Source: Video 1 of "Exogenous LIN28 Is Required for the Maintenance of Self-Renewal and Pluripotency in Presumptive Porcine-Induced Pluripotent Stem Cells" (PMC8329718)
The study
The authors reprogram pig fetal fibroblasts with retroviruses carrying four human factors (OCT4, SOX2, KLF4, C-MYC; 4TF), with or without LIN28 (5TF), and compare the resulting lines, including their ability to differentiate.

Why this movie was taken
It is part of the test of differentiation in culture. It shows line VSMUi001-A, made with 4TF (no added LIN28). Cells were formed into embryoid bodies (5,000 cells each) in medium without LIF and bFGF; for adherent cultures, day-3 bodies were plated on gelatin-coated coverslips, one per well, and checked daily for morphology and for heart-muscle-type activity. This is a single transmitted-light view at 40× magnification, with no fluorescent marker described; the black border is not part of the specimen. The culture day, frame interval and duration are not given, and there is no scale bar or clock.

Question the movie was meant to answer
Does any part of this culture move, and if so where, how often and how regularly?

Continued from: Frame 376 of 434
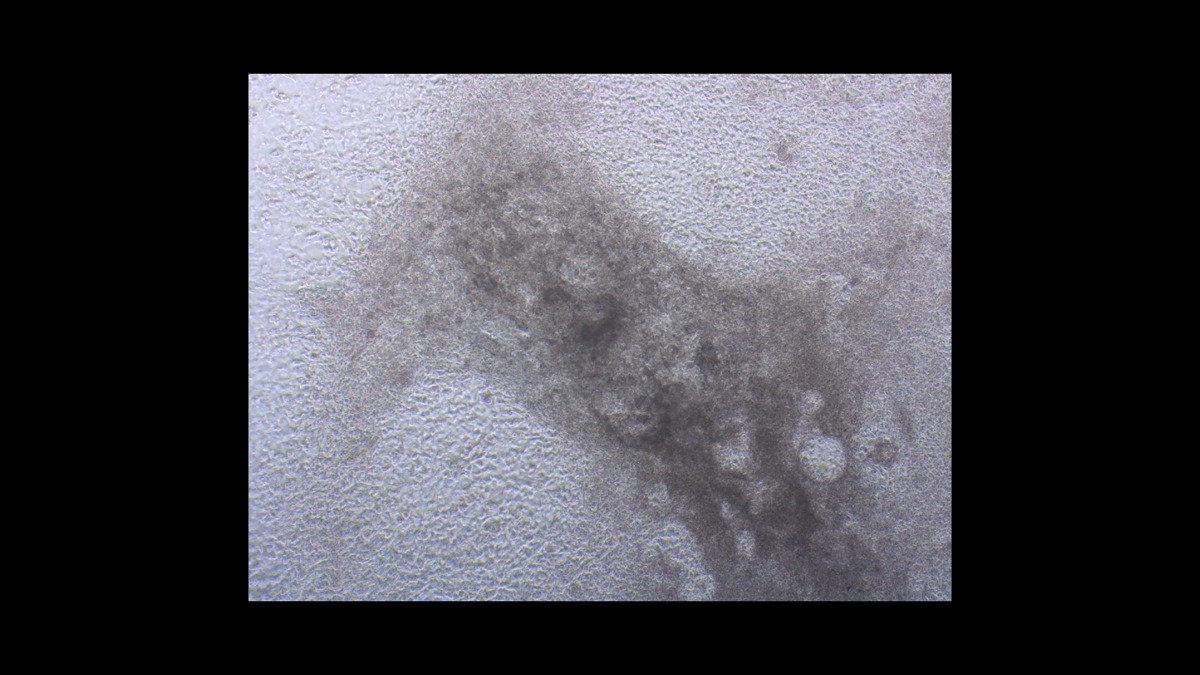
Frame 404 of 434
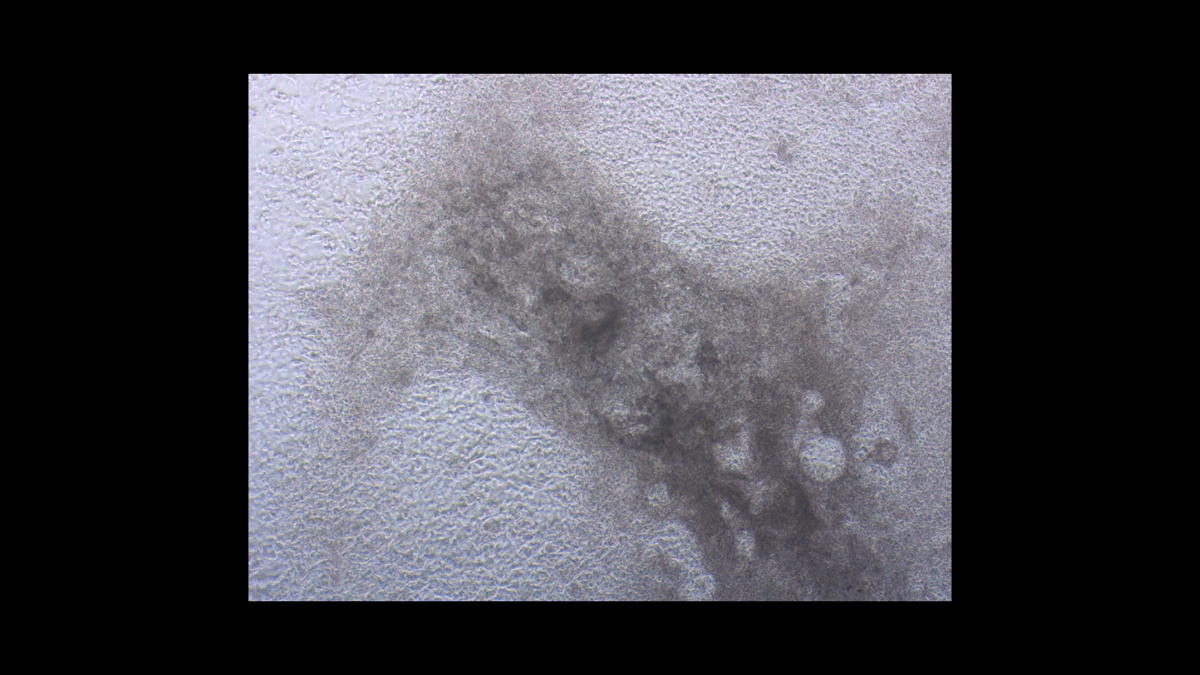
The contractile patch completes its twelfth probable twitch and then rests. At frame 376 mainly the folds toward the cysts and the lower flank had moved. From frame 379 to frame 384 the folds have nearly returned, while the pale streak beside the dark clumps has drawn into a compact spot and the tissue above the ring-like feature is pulled instead. From frame 385 the resting arrangement is back, and it holds through frame 404, while the cysts and thin sheet stay still.

The contraction therefore passes along the ridge from the cyst side to the far end, with the first part relaxing as the last part shortens. The first and seventh twitches began at the same site, and several others ended in the same order, so this is a repeated path rather than a chance pattern. An impulse spreading between coupled cells is the simplest explanation; tension building in passive tissue is less likely to move the far end while the near end lets go, but is not excluded. The whole passage takes about 12 frames here. At the usual spacing the next twitch is due at about frames 403 to 415, so rest at frame 404 does not yet mean a missed beat.

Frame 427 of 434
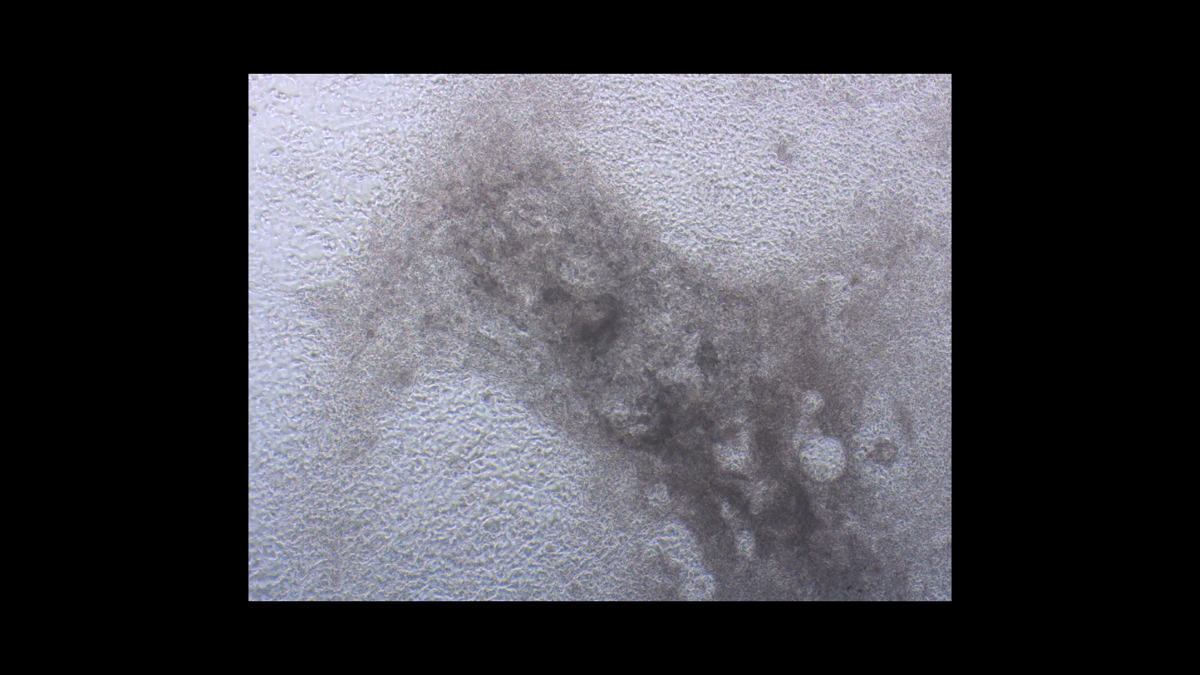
The contractile patch probably fires a thirteenth time, within its predicted window, then rests. From frame 409 to frame 414 the folds toward the cysts, the pale streak beside the dark clumps and the tissue above the ring-like feature have all rearranged, and the long strand on the flank has lost definition. From frame 415 the folds are back, but the tissue above the ring stays partly displaced through frame 420. From frame 421 the whole ridge is at rest through frame 427, while the cysts and thin sheet stay still.

The far end again relaxes last, in keeping with a contraction that starts on the cyst side. The twitches have come every 30 or 36 frames as shown, and the average is still near 32 to 33. Repeated return to one resting shape suggests a stable patch paced by its own cells, with modest variation and no missed beat. Immature cardiomyocytes fit best, but rhythmic smooth muscle is not excluded without markers or electrical recordings.

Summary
An attached embryoid body holds a patch of contractile cells in its thick ridge and pale flank. The patch twitches thirteen times, filling the ridge near frames 22, 52, 82, 118, 148, 184, 214, 244, 280, 310, 346, 382 and 412, with none missed. Each twitch draws tissue from both sides toward the dark clumps beside the ring-like feature, by up to about 0.3% of the field width, and the ridge then returns to the same resting shape, probably pulled back by elastic neighbours and matrix. The movement starts in the folds nearest the cysts and ends in the tissue above the ring, so one pacing group near the folds probably drives the patch. The ridge is displaced for about 6 frames, up to 12 where the passage along it is caught, and is relaxed for most of each cycle. In other stem-cell cultures this pattern comes from immature cardiomyocytes, where calcium release drives shortening and calcium removal allows relaxation. Neither calcium nor cell identity is shown here.

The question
Yes, part of the culture moves. The movie answers where and how regularly clearly, but how often only partly. Motion is confined to the ridge around the ring-like feature, its flank and the folds toward the cysts; the large cyst, the darkest cyst-bearing tissue and the thin sheet stay still. Good examples are frames 205–210 (folds only), 211–216 (whole ridge) and 217 (recovered), or 241–246 against 253. The average interval is 32 to 33 frames. The rate cannot be given per minute without the frame interval. Rhythmic beating that travels along the tissue supports cardiac differentiation, and the authors' caption calls it cardiac, but rhythmic smooth muscle is not excluded.

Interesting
First, the twitch travels. In seven of the thirteen the folds move one image before the rest, always at the same place, and in several the far end relaxes last. The order is well supported; its cause is not. An impulse crossing gap junctions is likelier than slow transfer of tension, because the folds let go while the far end is still pulled. Yet in human stem-cell-derived cardiomyocyte sheets the order of contraction did not always match that of the electrical impulse [PMC7511828]. Fast calcium or voltage mapping, with and without a gap-junction blocker, would separate them.

Second, the pacemaker is steady but not perfectly so. Each image is repeated for six frames, so spacings appear only as 30 or 36. How far each twitch has travelled when imaged suggests true intervals of mostly 31 to 35 frames, with one of about 28 between the sixth and seventh. They may lengthen slightly toward the end, by a frame or two. Confidence is moderate for the short interval and low for the trend, since uneven recording could mimic either. Faster recording would settle it, and ivabradine, which slows beating in human stem-cell-derived embryoid bodies [PMC6773847], could test for a pacemaker current.

Third, motion stops short of both the thin sheet and the darkest tissue around the cysts, so stacking of cells alone does not predict beating. In the companion movies of two lines made with LIN28, beating also lies in looser outgrowth beside dense dark masses that do not visibly move, though those may be too opaque to show it. Muscle may form only in part of the outgrowth, or still regions may be held by adhesion. Staining for cardiac troponin T and smooth-muscle myosin, with calcium imaging across the edge, would test this.

